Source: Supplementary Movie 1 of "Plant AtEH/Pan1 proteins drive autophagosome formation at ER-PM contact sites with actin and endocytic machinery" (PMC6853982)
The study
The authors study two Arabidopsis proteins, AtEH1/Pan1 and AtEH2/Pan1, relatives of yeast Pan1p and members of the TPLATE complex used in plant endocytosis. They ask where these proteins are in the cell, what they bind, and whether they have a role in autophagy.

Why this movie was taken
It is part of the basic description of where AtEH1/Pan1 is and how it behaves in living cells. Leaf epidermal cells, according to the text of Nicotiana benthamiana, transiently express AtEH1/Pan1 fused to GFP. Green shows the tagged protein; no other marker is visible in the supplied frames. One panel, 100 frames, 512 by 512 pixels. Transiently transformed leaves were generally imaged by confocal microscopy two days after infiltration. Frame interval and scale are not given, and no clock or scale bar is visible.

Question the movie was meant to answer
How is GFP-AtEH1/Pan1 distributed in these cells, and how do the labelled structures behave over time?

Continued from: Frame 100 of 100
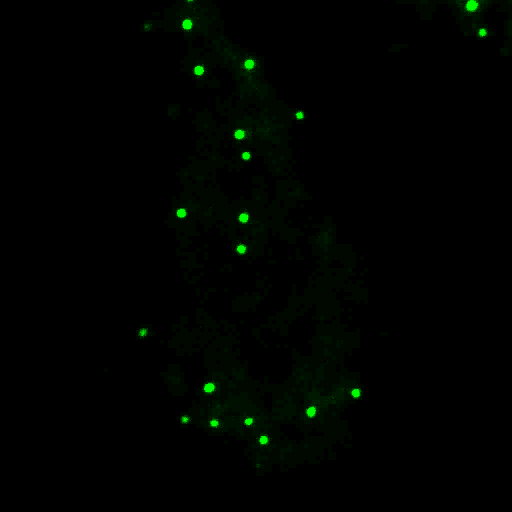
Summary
The leaf epidermal cell concentrates most detectable GFP-AtEH1/Pan1 into about twenty discrete bodies, with a faint, probably cytosolic pool between them. Many bodies travel in short runs and pauses, sometimes reversing or passing in opposite directions, as expected of actin–myosin transport or streaming around the vacuole. Frames 7–40 show staggered runs, a reversal and repeated contacts followed by separation. Two encounters end with one body of about the partners' summed volume: the central lower pair between frames 35 and 36, and the lower left pair between frames 94 and 95. Both probably coalesce. Encounters around frames 8–10, 66, 81 and 99 also leave one body but are ambiguous. In frames 40–79, bodies slip past neighbours, travel in tandem and part, while others barely move. The haze spreads over more of the cell at frames 47–48 and remains more extensive, probably because more cytoplasm lies in focus. Similar numbers of bright bodies are visible at the start and end, so the population is neither dispersing nor collapsing into a few large bodies. Most other appearances and losses probably reflect passage through focus. No frame interval or scale is given, so frame numbers are the only timing and physical speeds cannot be calculated.

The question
The movie largely answers the distribution and behaviour question. GFP-AtEH1/Pan1 is mainly in sparse, durable bodies of varied size with a weak diffuse pool, clear in frames 1, 33, 60, 79 and 100. The bodies move individually and intermittently (7, 28, 40, 57–71), usually separate after contact (8, 30–31, 90) and occasionally coalesce (35–36, 94–95). The authors' description, apparently swapped with that of a data file, calls this homotypic fusion of labelled autophagosomes; the movie supports the joining but not the identity. Saturation and focal drift prevent measurement of protein amount and complete lifetimes. The frames cannot show whether the bodies lie at the plasma membrane, are membrane-bound, or take part in autophagy. Nor do they test whether overexpression creates them.

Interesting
Contact usually ends in separation, but two pairs each become one body with about the summed volume. The flank body made in frames 35–36 stays large for more than fifty frames before it leaves focus. I am fairly confident these are coalescences, but not whether liquid-like assemblies or membranes fused. In later work, overexpressed AtEH proteins formed condensate-like puncta in N. benthamiana, and puncta in Arabidopsis roots were seen to fuse [PMC7615741]. Fast z-stacks without saturation, two-colour photoconversion and electron microscopy would test it.

A few bodies barely move while others run past. One at the upper margin, on the same side as the large flank body, keeps within about half its own diameter of one place from frame 33 to 100. It may be anchored, perhaps at a membrane-contact site. I am confident of the stillness, but not of its cause. Co-imaging actin, ER and contact-site markers, with latrunculin treatment, would test it; latrunculin was used to stop AtEH1 condensates moving in later work [PMC7615741].

Bodies and haze sometimes part company: in frame 57 the large flank body outruns its haze. This suggests motor pulling rather than passive streaming, with low to moderate confidence. Tracking bodies beside inert cytoplasmic particles, with and without myosin inhibition, would separate the two.

